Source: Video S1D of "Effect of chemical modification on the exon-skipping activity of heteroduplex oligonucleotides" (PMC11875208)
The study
The authors pair a splice-switching oligonucleotide containing locked nucleic acid (LNA) with a complementary strand, vary the chemistry of that strand, and test exon skipping and the behaviour of both strands inside cells.

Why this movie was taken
It is one of a set comparing complementary-strand designs, a single-stranded control and a lipid-only control. Here HEK293 cells were transfected, using Lipofectamine RNAiMAX, with 10 nM duplex, most likely with complementary strand R5 (RNA with phosphorothioate linkages at its 5′ and 3′ ends). Single panel merging phase contrast (grey) with two fluorescence channels: green, 6-FAM on the LNA strand; red, Alexa 647 on the complementary strand; yellow, both together. The Hoechst nuclear channel is not part of the merge. Widefield microscope, 20×, one field, one image every 30 min from immediately after transfection to 24 h. Scale bar 100 µm.

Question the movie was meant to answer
Where in the cells are the two labelled strands, and does the distribution of each change over the 24 h after transfection?

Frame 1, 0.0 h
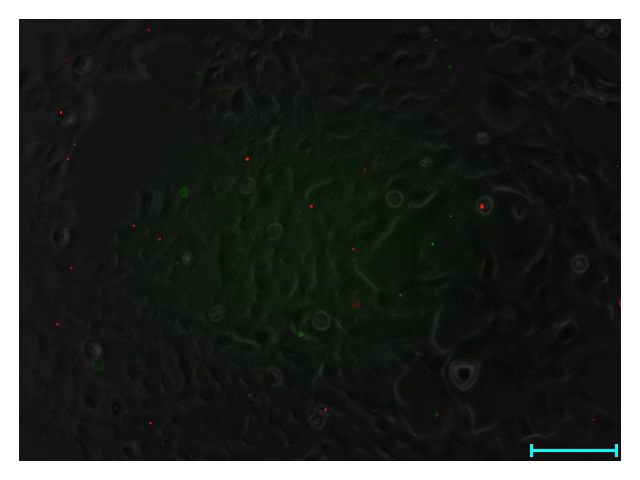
HEK293 cells grow here as a patchy adherent sheet, with rounded cells that are probably dividing, loosely attached or dying. Cationic lipid packs the duplexes into lipoplexes, which normally settle onto cells, bind the membrane and are endocytosed. Most cargo then stays in endosomes and lysosomes, while a small fraction escapes to the cytosol. The LNA strand must reach the nucleus, where it base-pairs with pre-mRNA and redirects splicing, so it has to part from its complement at some point. Nucleases could cut an RNA complement, and terminal phosphorothioates should slow attack from its ends. With 6-FAM on the LNA strand and Alexa 647 on the complement, the movie tests whether the strands travel together and then separate, although each dye reports its strand only while still attached.

Delivery has barely begun: no cell shows a filled cytoplasm or nucleus. The complement appears as scattered puncta, some over apparently cell-free gaps and a few against rounded cells, so these are probably lipoplexes outside cells or just landing. Fewer 6-FAM spots are visible, mostly apart from the Alexa 647 spots. That need not mean separated strands, since drift between exposures or 6-FAM quenching in dense complexes could hide overlap. The broad central 6-FAM haze ignores cell outlines, so it is background rather than uptake.

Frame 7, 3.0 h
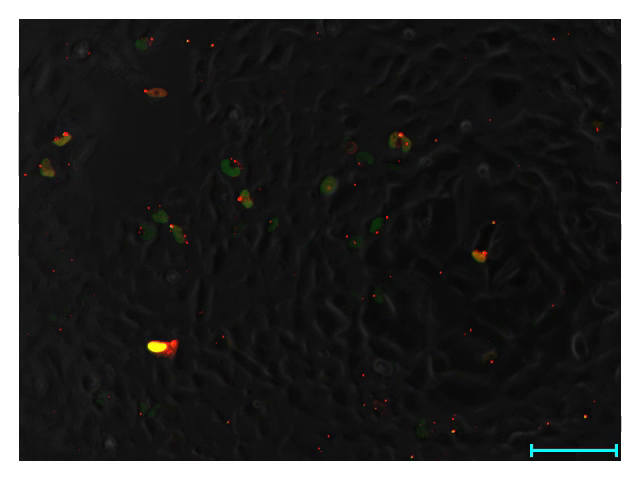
The duplex is now escaping into single cells in separate bursts and collecting in their nuclei. From 0.5 h on, some cells fill with smooth, oval or kidney-shaped signal, probably nuclear although Hoechst is not shown, with Alexa 647 puncta lying alongside. Each fill appears within one 30-min interval, as expected if an endosome ruptures and the freed oligonucleotides diffuse through nuclear pores. The brightest cell had only a compact spot at its site at 1.5 h and was saturated with both labels by 2.0 h.

Newly filled nuclei usually carry both dyes, then lose Alexa 647 faster than 6-FAM: one filled at 0.5 h shows mainly 6-FAM by 1.5 h. Both strands' labels therefore enter together, but nothing here reports whether they are still paired. With a related heteroduplex, FRET showed the strands parting in the endosome at the moment of release (PMC7933600), so what leaves the nucleus may already be free complement, a cut fragment or its dye. Bleaching is an unlikely cause, because neighbouring puncta stay bright and nuclei in other duplex movies of this set keep most of their Alexa 647 over the same time. Those puncta are probably endosomal cargo; acid and crowding dim 6-FAM, so they may still hold duplex.

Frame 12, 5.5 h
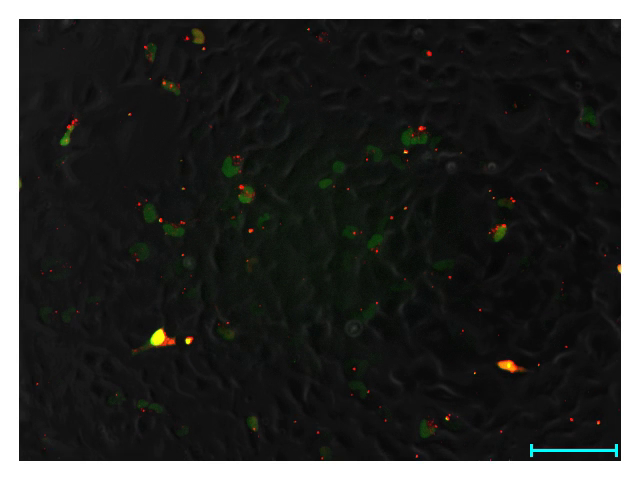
The nuclei are keeping the LNA strand while losing the complement's label, and new escapes continue. Near the upper edge, a cell filled by 4.0 h with mostly Alexa 647 and had shifted toward 6-FAM by 5.5 h. A neighbour dominated by Alexa 647 at 3.0 h made the same shift, so the change takes roughly 1–2 h after filling. An indented nucleus holds its 6-FAM throughout, with Alexa 647 puncta clustered in the indentation, a common place for late endosomes and lysosomes. Phosphorothioate ends, if this is R5, evidently don't prevent the loss; internal RNA cleavage or unwinding could explain it, and separation might also unquench 6-FAM.

The brightest cell remains saturated, hiding any nuclear loss, but its cytoplasm and thin process show mainly Alexa 647. This suggests nuclear retention of LNA, probably by protein or RNA binding, while complement or dye fragments stay cytoplasmic. Another cell fills strongly between 5.0 and 5.5 h, so entry remains asynchronous.

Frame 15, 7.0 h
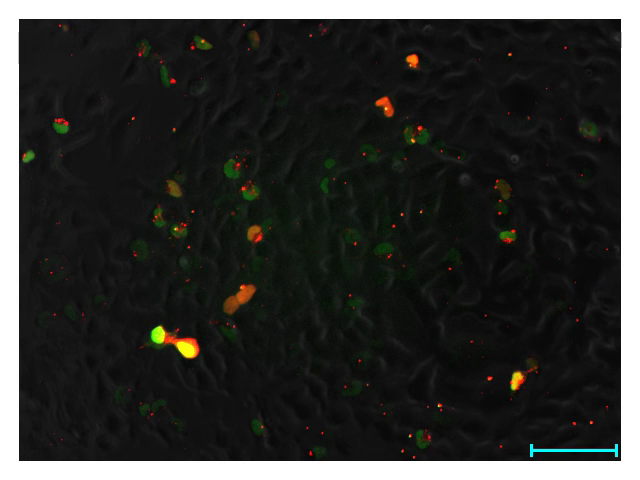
Double-labelled complexes can wait at a cell for very different times before they release. Three sites that fill at 7.0 h each held only a compact spot carrying both labels at 6.5 h. Another cell, filled at 6.0 h, had held such a spot since 3.5 h. The brightest cell's neighbour also went from spot to saturated nucleus with an Alexa 647-rich rim by 6.0 h, after its spot had sat there since at least 4.5 h. Slow uptake, or a wait for the endosome to mature and rupture, could explain the longer delays. The long-lived Alexa 647 clusters beside LNA-positive nuclei are probably late compartments that rarely leak. One spot preceded two touching nuclei with matching signal, perhaps a binucleate cell or still-connected daughters.

Cells filled at 6.0 h began rich in Alexa 647, and two have already shifted toward 6-FAM. The brightest cell's nucleus, filled by 2.0 h, now shows the shift too. Its delay could mean that a large dose takes longer to unwind or cut, or that saturation masked earlier loss. The LNA strand remains nuclear throughout.

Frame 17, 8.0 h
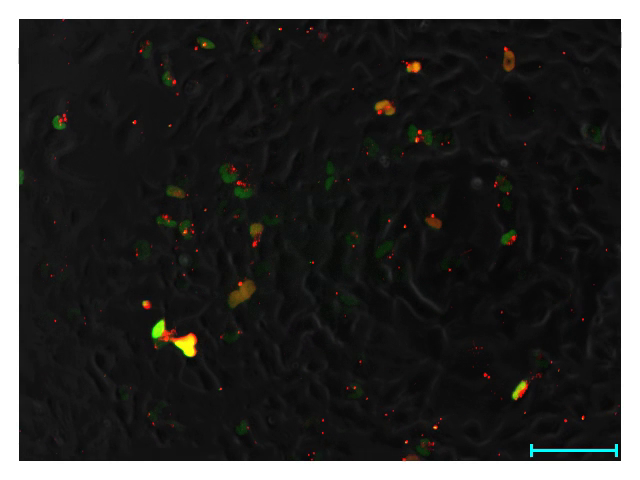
The nuclei that filled at 7.0 h are already losing the complement's label, so strand loss can begin within 30–60 min of escape, a little sooner than my earlier 1–2 h estimate. In the two touching nuclei, Alexa 647 falls by about 40% within the hour while 6-FAM holds or rises slightly, pointing mainly to loss of the complement or its dye. They share the same decline, as expected if one release event supplied both with the same duplex. The cell that filled to saturation at 5.5 h has also lost about half of its nuclear Alexa 647 by 7.5–8.0 h with 6-FAM steady, so a heavy load is not always cleared slowly.

Entry continues: one cell near the upper edge fills at 7.5 h where a spot carrying both labels sat at 7.0 h, and another fills by 8.0 h. Both begin Alexa 647-rich. The first leaves a small unlabelled patch inside its nucleus, probably a nucleolus excluding the oligonucleotides.

Between the brightest pair, the smooth Alexa 647 signal breaks into granules, suggesting that cytosolic complement is being cleared while vesicle-held material remains. A large double-labelled spot has appeared nearby, possibly a newly arrived lipoplex.

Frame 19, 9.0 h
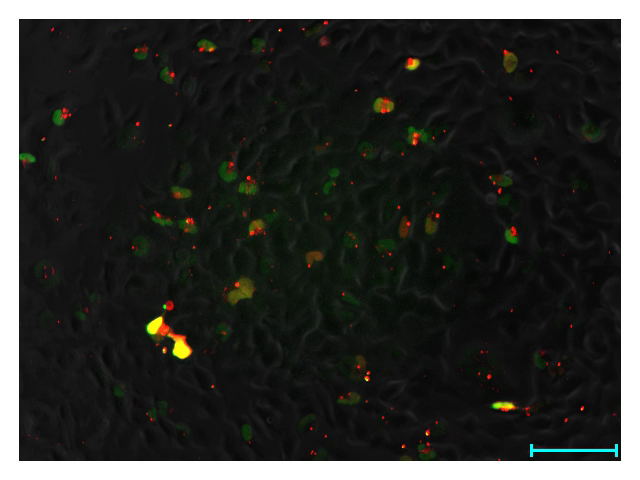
The brightest cell, filled since 2.0 h, regains the complement's label and may have taken a second dose of duplex. Its nuclear Alexa 647 had fallen to about half by 8.0 h, while 6-FAM stayed saturated, but by 8.5 h Alexa 647 is back near saturation and is still there at 9.0 h. The granular signal between it and its neighbour is also stronger and more continuous. No complex can be shown to have emptied into it: the large double-labelled spot leaves its former site by 8.5 h, but comparable spots lie just beside the pair at 8.5 and 9.0 h. Transfer from the touching neighbour or cytoplasm overlying the nucleus could also contribute. If this is a new release, earlier escape does not prevent another, and a cell's dye ratio reflects its latest release as well as its first.

Elsewhere, first releases continue: a kidney-shaped nucleus fills Alexa 647-rich by 9.0 h where a spot had sat since 8.0 h, and the spot remaining beside it suggests incomplete release. Nuclei filled at 7.5–8.0 h have already shifted toward 6-FAM, supporting loss within about an hour. The faint additional 6-FAM nuclei are less certain, because background haze also rose.

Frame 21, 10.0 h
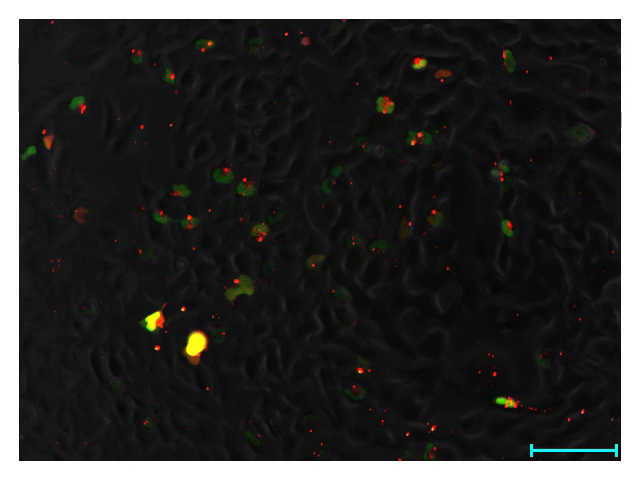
Loss of the complement now repeats in cell after cell. The kidney-shaped nucleus that was Alexa 647-rich at 9.0 h is more balanced by 10.0 h, and several others now show mainly 6-FAM. In the elongated cell near the lower edge, smooth Alexa 647 has faded from the nucleus, leaving 6-FAM there and Alexa 647 granules beside it and along the process, probably cargo still in vesicles. The two touching nuclei keep some of both labels, so clearance starts quickly but can take over 3 h.

Three more cells fill Alexa 647-rich, one by 9.5 h and two by 10.0 h, each at or beside a spot present 30 min earlier.

The brightest pair has parted: their bridge is gone by 9.5 h. The neighbour, which filled at 6.0 h, is compact and smoothly rounded by 10.0 h, entering mitosis or dying. The cell filled by 2.0 h stays irregular and keeps the Alexa 647 it regained at 8.5 h, so rounding does not explain that rise and contact with the neighbour is not needed to sustain it. The faintest 6-FAM nuclei dim as background haze drops, so that need not be LNA loss.

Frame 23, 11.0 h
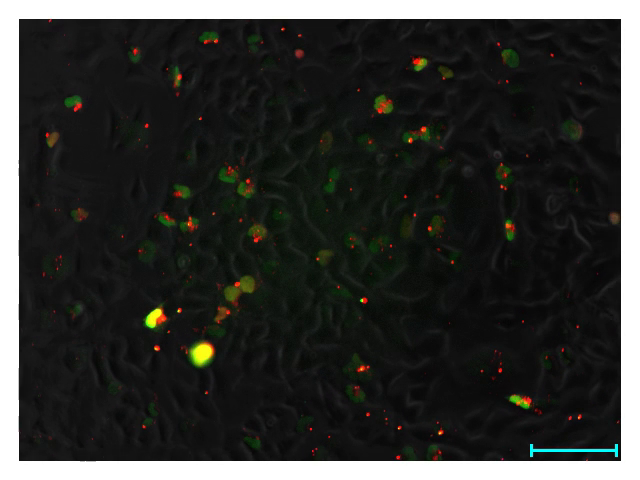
The cells continue to separate the strands after escape, but at different rates. The nucleus near the upper edge that was Alexa 647-rich at 10.0 h is mixed by 10.5 h and mainly 6-FAM by 11.0 h, and a dimmer central nucleus makes a similar shift. A cell near the opposite edge keeps substantial Alexa 647 throughout, and the two touching nuclei still hold both labels after 4 h. Dose, nuclease activity and slow leakage from endosomes could all contribute.

Entry is also still going on: beneath the touching pair, a cell fills Alexa 647-rich by 10.5 h near earlier puncta. By 11.0 h a faint nucleus appears with both labels, more likely a small release than 6-FAM haze, which has risen again and may exaggerate the other weak nuclei.

The compact cell of the former bright pair, the one filled at 6.0 h, has now been rounded for about an hour without visibly dividing, so mitosis and death both remain possible. Its 6-FAM and Alexa 647 are offset at 10.5 h, which probably reflects movement between exposures, not strand separation.

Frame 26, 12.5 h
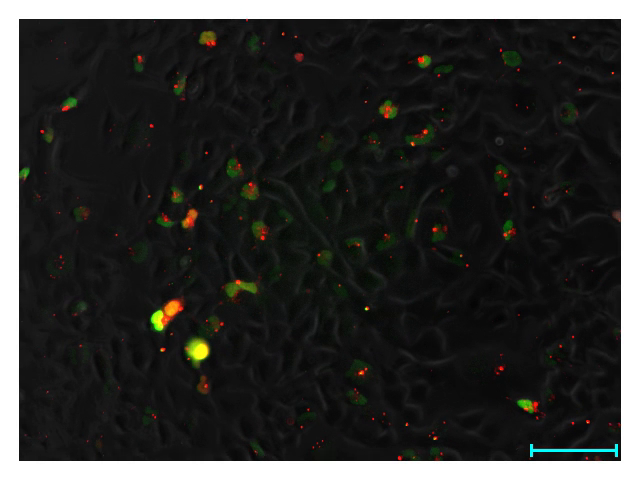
Cells that already hold nuclear LNA can take in duplex again, and this interval shows it more clearly than the ambiguous cell filled at 2.0 h did. One central nucleus, mainly 6-FAM with puncta alongside through 12.0 h, becomes Alexa 647-rich by 12.5 h; a nucleus at the upper edge regains milder Alexa 647 at 12.0 h and keeps it. A later endosomal release into the same cell fits best, and repeat release in single cells is also recorded with siRNA lipoplexes (PMC9968291), so complement clearance does not block new duplex from entering.

First releases also continue. A cell touching the bright 6-FAM-rich nucleus fills by 11.5 h, after a double-labelled spot had sat close by for about 2 h, and is still Alexa 647-rich an hour later. The neighbours' distinct ratios argue against free exchange of duplex between them. Another cell fills weakly by 12.0 h, again at an earlier spot.

Elsewhere, the Alexa 647-rich cell beneath the touching pair fades toward 6-FAM, and the pair drifts slowly the same way. The rounded cell, compact for about 2.5 h without dividing, is now more likely dying or mitotically arrested.

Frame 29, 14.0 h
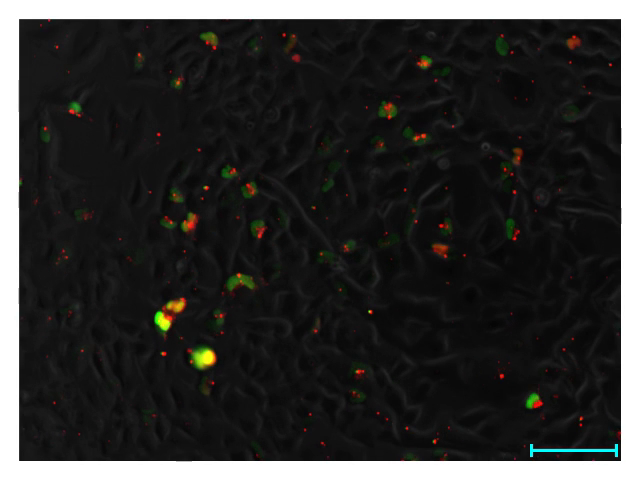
The cells begin to clear a second dose of complement as they did the first. In the central nucleus that became Alexa 647-rich at 12.5 h, that label falls by about a third between 13.0 and 14.0 h, with much of the rest in adjacent puncta, so earlier exposure has not exhausted whatever unwinds or cuts the duplex. The bright cell touching the 6-FAM-rich nucleus is slower, having lost only about a quarter of its peak Alexa 647 2.5 h after filling, as a larger dose might. The two touching nuclei are now mainly 6-FAM, 7 h after filling. Their 6-FAM is also brighter than at filling, so separation may be relieving some quenching.

Entry continues, with Alexa 647-rich fills at 13.5 and 14.0 h. One cell near the upper edge fills at 14.0 h where a spot had sat since at least 12.5 h, another release well after arrival.

The elongated cell near the lower edge, filled to saturation at 5.5 h, draws in to a compact body by 13.5 h. Its Alexa 647 granules gather beside a nucleus holding 6-FAM and only about a tenth of its early Alexa 647. The bright cell rounded earlier is still undivided after about 4 h, making normal mitosis unlikely. Faint 6-FAM nuclei dim along with background haze, so LNA loss can't be inferred.

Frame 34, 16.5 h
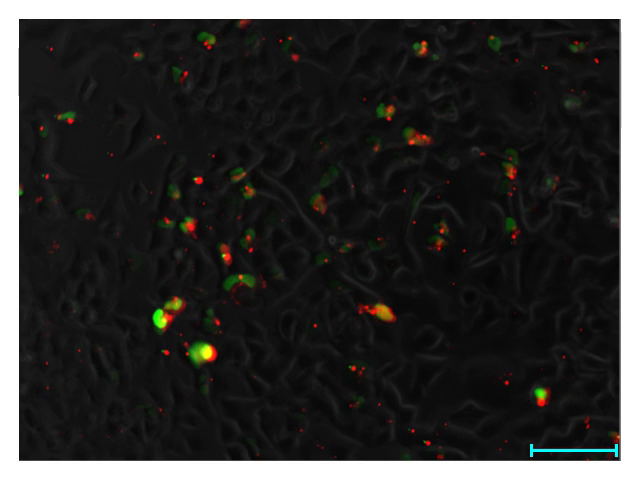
The strongest new release shows the whole sequence in one cell. A double-labelled spot that had waited there since 11.0 h gives way to a bright, Alexa 647-rich fill by 14.5 h, with a remnant still beside it, and the fill shifts to a near-even mix by 16.5 h. Its Alexa 647 persists as granules along a process, probably vesicle-held cargo. Two dimmer cells, Alexa 647-rich at 14.0 h, become mainly 6-FAM or mixed by about 15.5 h, so dose may again slow the shift.

Entry hasn't stopped. A central cell fills weakly by 15.0 h near an earlier spot, and another fills at 16.5 h, about an hour after a double-labelled spot appeared there. Near the upper edge, a site with 6-FAM-positive nuclei brightens in Alexa 647 at 16.0 h, either a repeat dose or a neighbour's first.

The cell filled by 2.0 h shifts further toward 6-FAM. The cell rounded since 10.0 h remains undivided, with an Alexa 647-rich edge lasting from 15.5 h. That is too persistent for movement between exposures alone; strand segregation or optical offset in a tall cell are possible. The elongated cell that contracted by 13.5 h is nearly circular with a bright phase edge from 15.5 h, so a second heavily loaded cell has rounded up.

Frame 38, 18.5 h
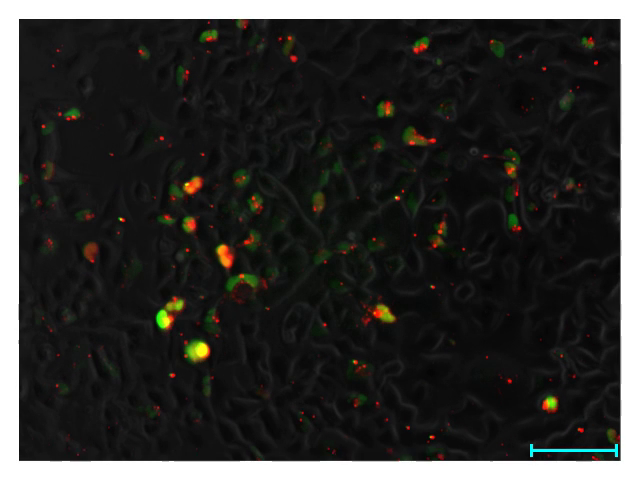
Release from a complex can be partial and drawn out. The cell that filled at 16.5 h brightens strongly by 17.0 h with its double-labelled spot still visible, and by 17.5 h the spot no longer stands out. It was probably emptied over two or three frames, so my early claim that each fill is complete within 30 min was too general. A second cell fills at 17.0 h where a spot had lingered since 12.5 h, the longest wait so far, yet a compact double-labelled spot remains beside its nucleus through 18.5 h, which suggests incomplete release. Both nuclei stay Alexa 647-rich after 1.5 h with only a slight shift, again as expected for large doses.

Entry continues: a dimmer, Alexa 647-rich nucleus appears at 18.5 h with no obvious preceding spot. Meanwhile, the large-dose cell filled at 14.5 h leans further toward 6-FAM, its Alexa 647 granules persisting alongside.

Weak 6-FAM nuclei dim at 17.5 h and recover, so they have not lost LNA. The bright rounded cell stays undivided, and its Alexa 647-rich edge narrows, favouring optical offset or cell tilt over lasting strand segregation. The other rounded cell, once elongated, shows Alexa 647 across its 6-FAM core again, more likely granules lying over a contracted nucleus than a new release.

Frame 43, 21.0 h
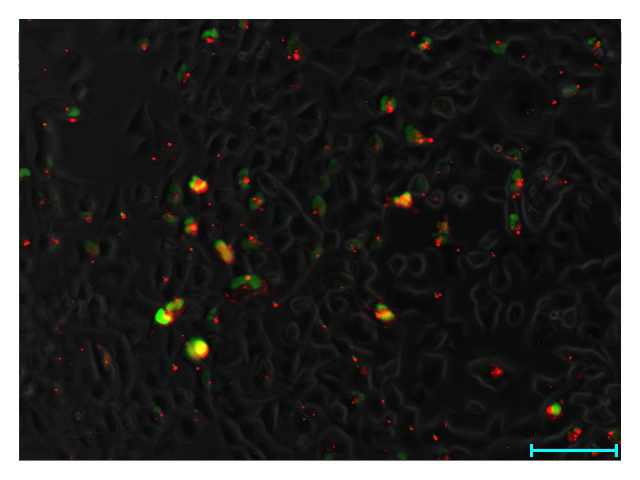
The cells are still taking in duplex in new bursts 19–21 h after transfection, and those loaded earlier are still separating the strands. One cell right of centre fills strongly and Alexa 647-rich by 19.0 h, where a double-labelled spot sat at 18.5 h, and becomes more balanced by 21.0 h. The dim nucleus first seen at 18.5 h has lost about 60% of its Alexa 647 by 21.0 h with 6-FAM unchanged, leaving it near-even. The two larger-dose cells filled at 16.5–17.0 h are slower: one is duller and still holds about half its peak Alexa 647, while in the other Alexa 647 becomes lumpy from 20.0 h as 6-FAM patches emerge. Those lumps probably mark vesicle-held or incompletely released cargo as free complement is cleared.

In the cell filled at 14.5 h, Alexa 647 granules line a long process through 20.0 h, then lie mostly beside the nucleus by 20.5 h, consistent with process retraction or vesicle transport.

Near the lower edge, a cell gains clustered Alexa 647 at 20.5–21.0 h with little 6-FAM, so endosomal accumulation is likelier than nuclear release. The bright rounded cell, undivided after 11 h, keeps both labels.

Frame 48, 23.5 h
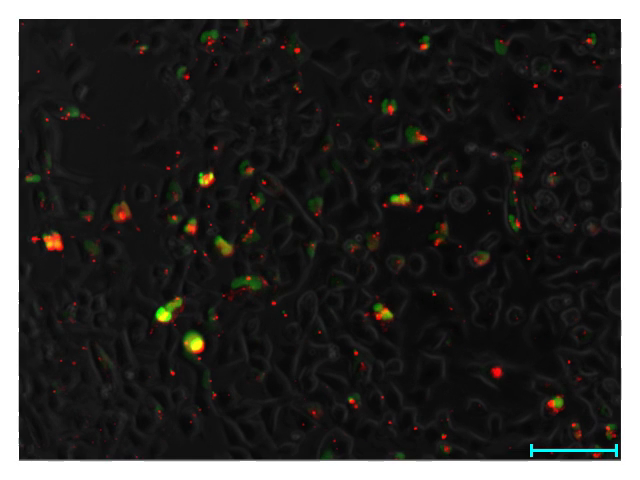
New duplex is still escaping close to 24 h, so the cells' dye mix reflects their different release times. Toward the left edge, a double-labelled spot that had waited since 18.5 h gives way to an Alexa 647-rich fill by 21.5 h. A bright remnant inside it is much less distinct by 22.0 h, suggesting the complex empties quickly once it opens, and the fill turns duller and slightly more mixed by 23.5 h. A smaller fill right of centre at 21.5 h shifts faster. Nearest the edge, a weakly labelled cell gathers Alexa 647 puncta by 22.5 h, then fills intensely by 23.5 h, probably a repeat dose.

The cell filled at 16.5 h reaches an even mix only now, about 6.5–7 h later: Alexa 647 is down to a third of its peak and 6-FAM is somewhat brighter than at filling, which separation could cause by relieving quenching. The cell filled at 17.0 h shows 6-FAM patches but keeps lumpy Alexa 647 and has not reached parity. The clustered Alexa 647 in the lower-edge cell has condensed into a compact ball with little 6-FAM and no nuclear fill, consistent with trapped vesicles or a shrinking cell.

The bright 6-FAM-rich nucleus filled by 2.0 h keeps its partial Alexa 647 overlap without a clear new rise.

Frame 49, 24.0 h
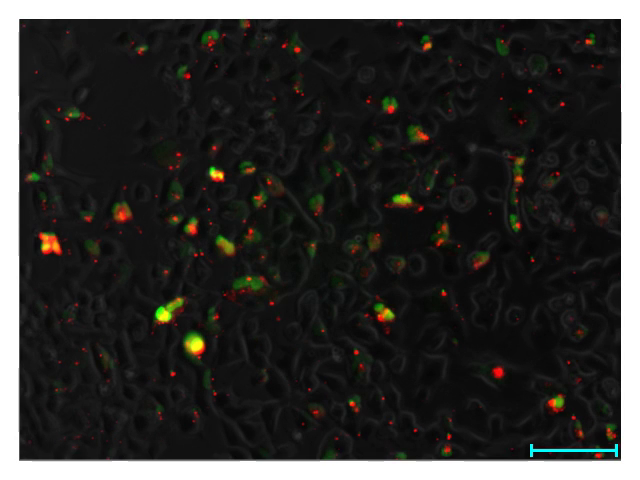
The cells end the 24 h still at different stages of strand separation, and release may not have stopped: one oval site near the upper centre gains weak signal in both labels, richest in Alexa 647, from 23.5 to 24.0 h. The intensely filled cell nearest the left edge stays Alexa 647-rich, as expected so soon after a large dose. Its signal is lobed and changes outline, and the spot beside it is no longer separate, so the label probably includes cytoplasm or vesicles, perhaps in a contracting or dying cell, rather than only a filled nucleus. Its neighbour, filled at 21.5 h, shows more 6-FAM at its margin while Alexa 647 concentrates in a lump, suggesting that free complement is being cleared faster than vesicle-held cargo.

Older nuclei keep 6-FAM with Alexa 647 granules alongside. The formerly elongated cell, round since about 15.5 h, holds a 6-FAM core within Alexa 647 granules, and the bright cell rounded by 10.0 h remains undivided after 14 h. Overall, the strands' labels seem to enter together, then the LNA label persists in nuclei while the complement's fades or stays in puncta. Cleavage, unwinding and dye loss can't be distinguished here, nor is splicing measured.

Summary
HEK293 cells take up the lipoplexes, and endosomal cargo reaches individual cells in separate bursts. At 0.0 h both labels were mostly scattered puncta, probably outside cells. From 0.5 h to the end, cells filled with smooth, nucleus-shaped signal, often where a double-labelled spot had waited, from 30 min to about 4.5 h. Some fills appeared within 30 min, while others built up over two or three frames. Fresh fills usually carried both strands' labels and were rich in Alexa 647, then shifted toward 6-FAM: a typical fill lost about 60% of its Alexa 647 within 2 h, but some took 6 h or more. The LNA label persisted in nuclei, probably through RNA or protein binding, while Alexa 647 remained in adjacent puncta that are probably endosomes or lysosomes. Some loaded cells apparently received second doses (12.5 h), so at 24.0 h the cells were at mixed stages.

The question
The movie answers partly. Both labels enter nucleus-shaped regions together (8.0 h). The LNA label then stays there, while the complement's label declines and persists mainly as puncta beside the nuclei. The two touching nuclei show this best: both labels at 8.0 and 11.0 h, mainly 6-FAM by 14.0 h and after. Late releases keep other cells Alexa 647-rich at 18.5 and 24.0 h, so the population never shifts in step. Bleaching is an unlikely cause, because nuclei in companion duplex movies keep most of their Alexa 647 over the same time. Lost Alexa 647 could still mean unwinding, cleavage or dye detachment, and the strands may already be unpaired on entry, as FRET showed for a related heteroduplex (PMC7933600). Nuclear location is inferred without Hoechst, and 6-FAM quenching may hide LNA in puncta. One field of an uncertain duplex cannot rank designs.

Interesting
Brighter fills tend to lose the complement's label more slowly: the one at 16.5 h took about 6.5 h to reach an even mix. The link is loose, since a cell saturated at 5.5 h lost half of its nuclear Alexa 647 by 7.5–8.0 h. Unwinding or cleavage may saturate, although continued leakage or display saturation could mimic this. Low to moderate confidence; microinject graded doses of FRET-paired duplex, with and without a nuclease-resistant complement.

Loaded cells can receive duplex again: a 6-FAM-rich central nucleus became Alexa 647-rich at 12.5 h, then lost about a third of that label by 14.0 h. Earlier escape apparently blocks neither re-entry nor the start of clearance. Fairly confident, though an overlying cell is possible; deliver two differently labelled duplex batches in sequence, with confocal imaging and a galectin reporter of endosome rupture.

Two of the most heavily loaded cells rounded up and were not seen to divide by 24.0 h: one filled at 6.0 h and rounded by 10.0 h, the other filled at 5.5 h, contracted by 13.5 h and was round from 15.5 h. This could be mitotic arrest or death from oligonucleotide, lipid or light, or chance; some cells also round in the companion movie without label, probably the lipid-only control. Low confidence; track many cells with chromatin and caspase markers, comparing dose, lipid-only and unilluminated controls.

